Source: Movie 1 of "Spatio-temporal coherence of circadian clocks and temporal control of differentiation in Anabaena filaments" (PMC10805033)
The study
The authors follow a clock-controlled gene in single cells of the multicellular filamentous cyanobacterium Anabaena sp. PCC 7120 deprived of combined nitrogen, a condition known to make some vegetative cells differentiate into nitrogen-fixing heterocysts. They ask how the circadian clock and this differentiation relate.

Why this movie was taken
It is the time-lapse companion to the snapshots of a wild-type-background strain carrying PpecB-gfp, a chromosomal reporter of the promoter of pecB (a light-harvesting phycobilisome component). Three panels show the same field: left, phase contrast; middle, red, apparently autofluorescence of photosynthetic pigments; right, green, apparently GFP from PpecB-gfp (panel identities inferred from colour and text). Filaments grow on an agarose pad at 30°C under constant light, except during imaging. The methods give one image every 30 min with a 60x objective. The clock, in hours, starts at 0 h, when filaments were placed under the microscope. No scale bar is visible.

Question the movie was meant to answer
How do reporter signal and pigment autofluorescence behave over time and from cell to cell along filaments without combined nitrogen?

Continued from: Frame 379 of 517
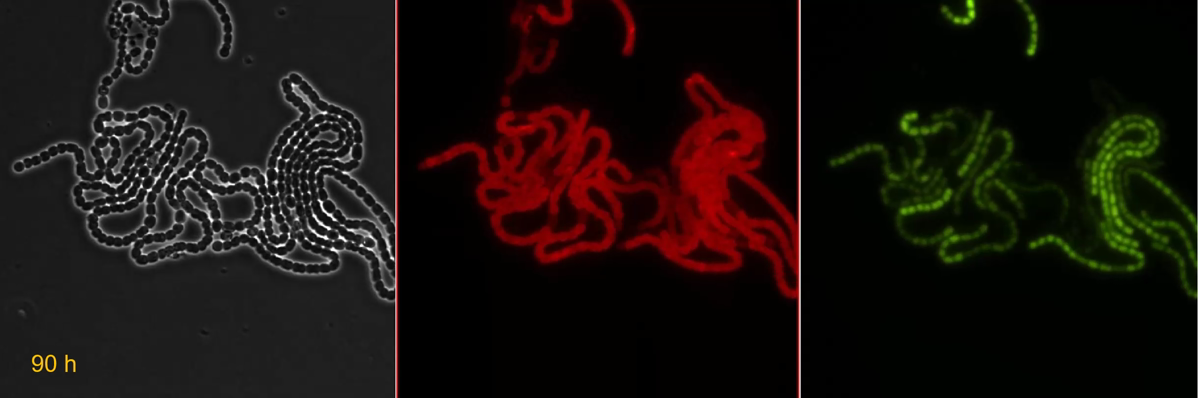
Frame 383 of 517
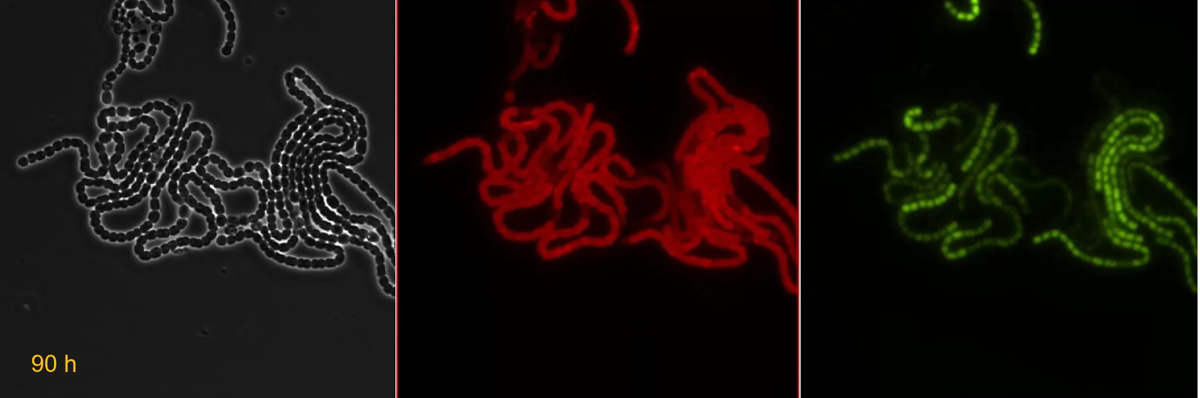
The filaments hold the same physiological state over this short interval. The clock still reads 90 h, and the strands shift almost entirely as a unit, so the cells are not visibly gliding and any elongation is too small to resolve.

PpecB-gfp keeps its spatial pattern: inner-bundle cells remain strong, the short hooked stretch in the left coils stays bright, and the outer hairpin and arched linking run remain nearly dark. Small brightness differences are shared across strands, so they do not show a new circadian turn. Vegetative stretches keep the contrasts they had built up over the preceding hours, as expected if promoter changes alter GFP content slowly.

The arched run also keeps its weak but continuous pigment autofluorescence along intact cells. That persistence makes momentary flicker unlikely, but it does not separate lower pigment content from a stable tilt out of focus. The run still looks unlike a single, isolated heterocyst.

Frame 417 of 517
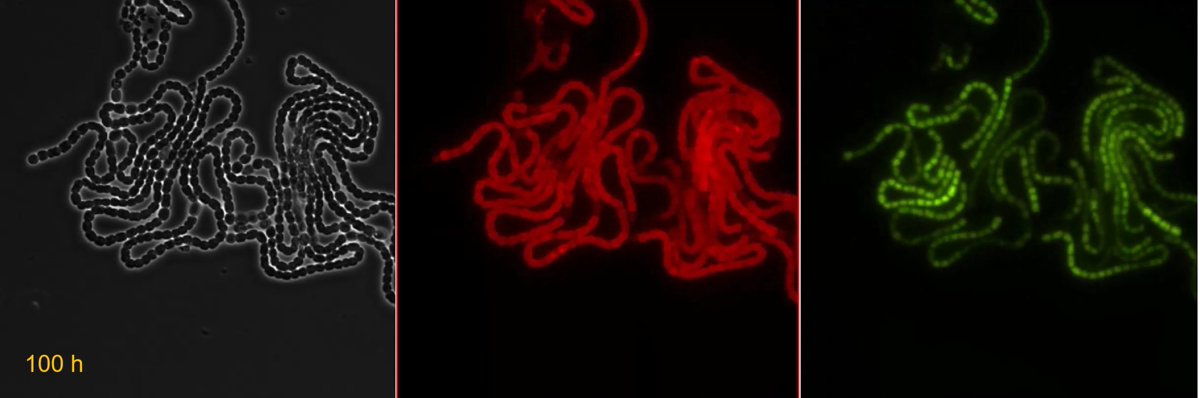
Different vegetative stretches turn over their pecB output in opposite directions as the clock goes from 90 to 100 h. The lower-left coils brighten first and then plateau, while the inner bundle loses its lead and the upper filament fades, yet both keep their pigment. Late on, the outer hairpin regains PpecB-gfp, strengthening the view that its cells were vegetative and only temporarily low in expression. These timings suit local circadian cycles out of step; nitrogen supply could still contribute, and no period is measured here.

Part of the arched run also appears to regain GFP while its pigment autofluorescence stays weak, further evidence that it is not simply a string of heterocysts.

Elongation carries the upper filament's end down into the coils and adds folds at the bundle's base. Autofluorescence rises in mid-bundle just as its cells blur in phase contrast, so crowded strands are probably stacking into a second layer rather than making more pigment.

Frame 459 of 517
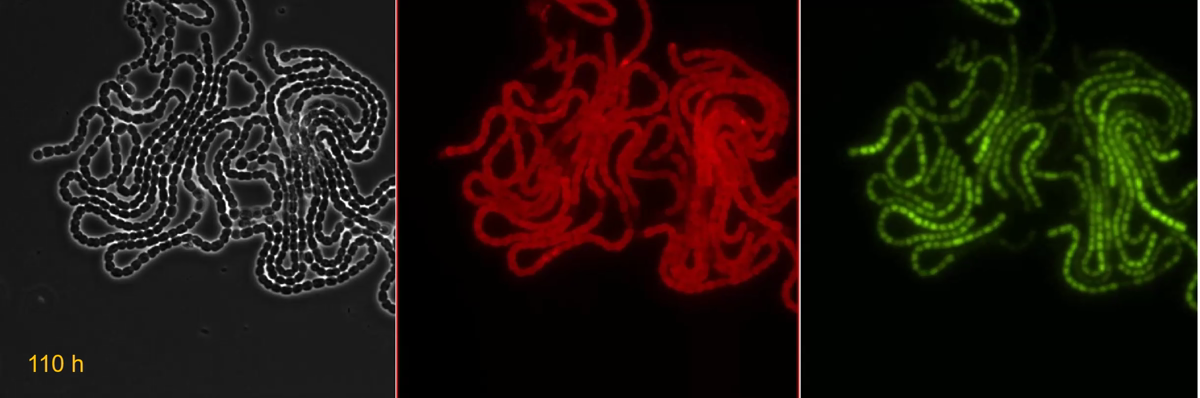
The vegetative filaments are redistributing pecB output again as crowding stress breaks one of them. From 100 to 110 h, the lower-left coils start with the strongest PpecB-gfp and then decline, while the bundle's inner strands and base brighten and become more even. The inner bundle had lost its lead before, so this reversal within one field again suits local clock-driven cycles out of step. Focus and shared brightness swings blur the timing, and nitrogen supply remains an alternative.

The outer hairpin, which had recently regained GFP, dims again but keeps its pigment. Late in the interval its tip opens abruptly, leaving two free ends. Growth stress at the sharp bend probably snapped it; no clear pigment-poor cell precedes the break, so a heterocyst is not required.

Elongation also pushes a free end upward out of the left coils. Mid-bundle autofluorescence evens out late, which fits changing overlap between strands better than pigment synthesis. The arched run still has weak pigment, but no new differentiation site is clear.

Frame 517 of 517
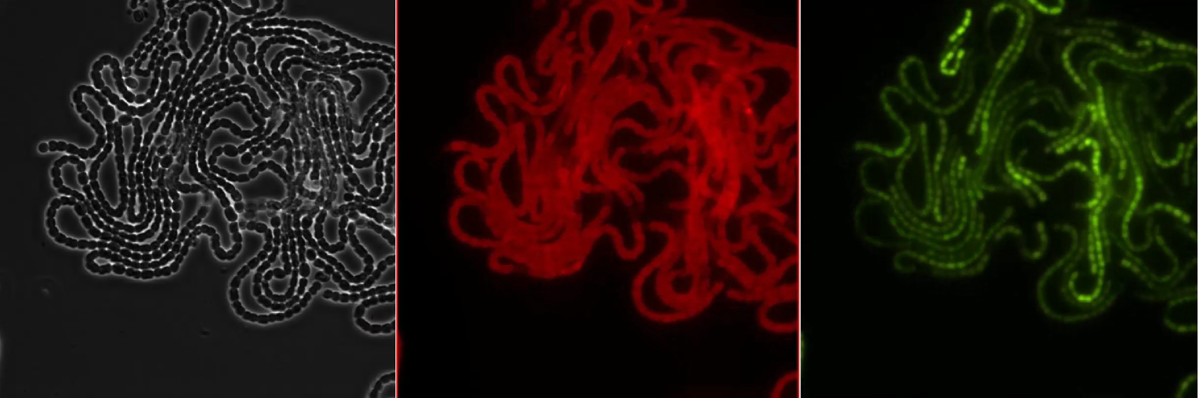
The vegetative stretches are still changing pecB output out of step as the movie ends, while growth packs them into a multilayered mass. PpecB-gfp falls in the lower-left coils and at their free end, but a short curled strand above them climbs from faint to among the brightest. In the bundle, GFP starts broad and fairly even, then narrows to a few inner strands, one staying bright down to its basal loop. Late on, the strands crossing the gap between coils and bundle, which had dimmed, light up again and become some of the brightest cells. Rescaling of the display may exaggerate a shared mid-interval dimming but cannot explain strands that brighten while others stay low. Dim coils keep their pigment, so low GFP there is more likely promoter downturn plus dilution by growth than heterocyst fate.

Mid-bundle autofluorescence rises again as its cells blur in phase contrast, strengthening the stacking interpretation. Crowding now hides individual cells, so the earlier heterocyst-like sites can no longer be followed reliably.

Overall, repeated local rises and falls under constant light fit clocks running in vegetative stretches alongside differentiation, though period and nitrogen effects remain unmeasured here.

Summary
Anabaena filaments divide labour: vegetative cells photosynthesise and divide, while heterocysts, in other work, fix nitrogen behind oxygen-limiting envelopes and dismantle their phycobilisomes. At 0 h every cell carries pigment autofluorescence and PpecB-gfp. Vegetative cells then elongate and divide throughout the filaments, and one filament fragments early. Before 48 h growth slows sharply, GFP falls unevenly, and a few cells begin to lose pigment: two sites drop to about 60% of the run between them, and a third cell swells.

From 48 h vegetative stretches regain GFP at different times, while the differentiating cells fall to about a tenth of their neighbours' GFP and half or less of their pigment. Growth then recovers, perhaps on nitrogen from these cells. Five arrowed sites show the heterocyst-like state, and the two I followed best keep it while the vegetative run between them lengthens by three quarters. Near 64 h, cells at one loop lyse. From 80 h to beyond 110 h, vegetative stretches brighten and dim in opposite directions, usually keeping their pigment. Growth buckles the filaments into coils, snaps a hairpin into free ends near 110 h, and finally stacks strands too densely to follow single cells.

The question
The movie answers partly. Initially both signals are nearly continuous (frame 1). Differentiating cells then lose both signals and do not visibly regain them, beside GFP-positive neighbours (frames 113–267, clearest at 169–201). Vegetative cells instead change GFP repeatedly while mostly keeping pigment: brightness is often similar among neighbours but differs between stretches (frames 133, 169, 343–517). The outer hairpin loses GFP, regains it by 100 h and dims again, so low GFP alone does not mark a heterocyst.

Circadian control is plausible but unproven. The GFP display appears rescaled to its brightest cell, so only differences between strands can be read, not overall rises or falls. No period was measured, cells were not tracked, and focus, uneven playback and overlap obscure timing. Late crowding hides the differentiated cells.

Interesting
1. Vegetative stretches brighten out of step (frames 143–169, 379–517). Clock phase may be shared locally through lineage or cell-cell communication and drift with distance; local nitrogen supply could also matter. I am fairly sure of the differences, unsure of the cause. Tracking lineages with a second clock reporter, in kai mutants and in mutants of the septal junctions that let cells exchange molecules, would test this.

2. Growth nearly stalls as the first cells lose pigment and resumes once they are depleted (frames 113–199). Vegetative cells may be waiting for fixed nitrogen. The stall is measured in one strand and one run; the cause is a guess. A nitrogenase reporter, or a strain unable to fix nitrogen, would test it.

3. A multicellular arched run has weak pigment but changing GFP (frames 343–417). Its vegetative cells might be degrading phycobilisomes under nitrogen stress while pecB stays responsive. Confidence is low, because tilt could dim the pigment. Z-stacks, single-cell spectra and an nblA reporter, which reports phycobilisome breakdown, would help.

4. Filaments come apart in different ways: a rounded terminal cell is shed (frames 148–156), loop cells lyse (frames 257–261), and a tight hairpin snaps between intact cells (frames 447–450). Growth stress may contribute, but nothing here measures it. Confining filaments in microchannels, with labelled septa and a dye for leaky cells, could separate lysis from breakage.

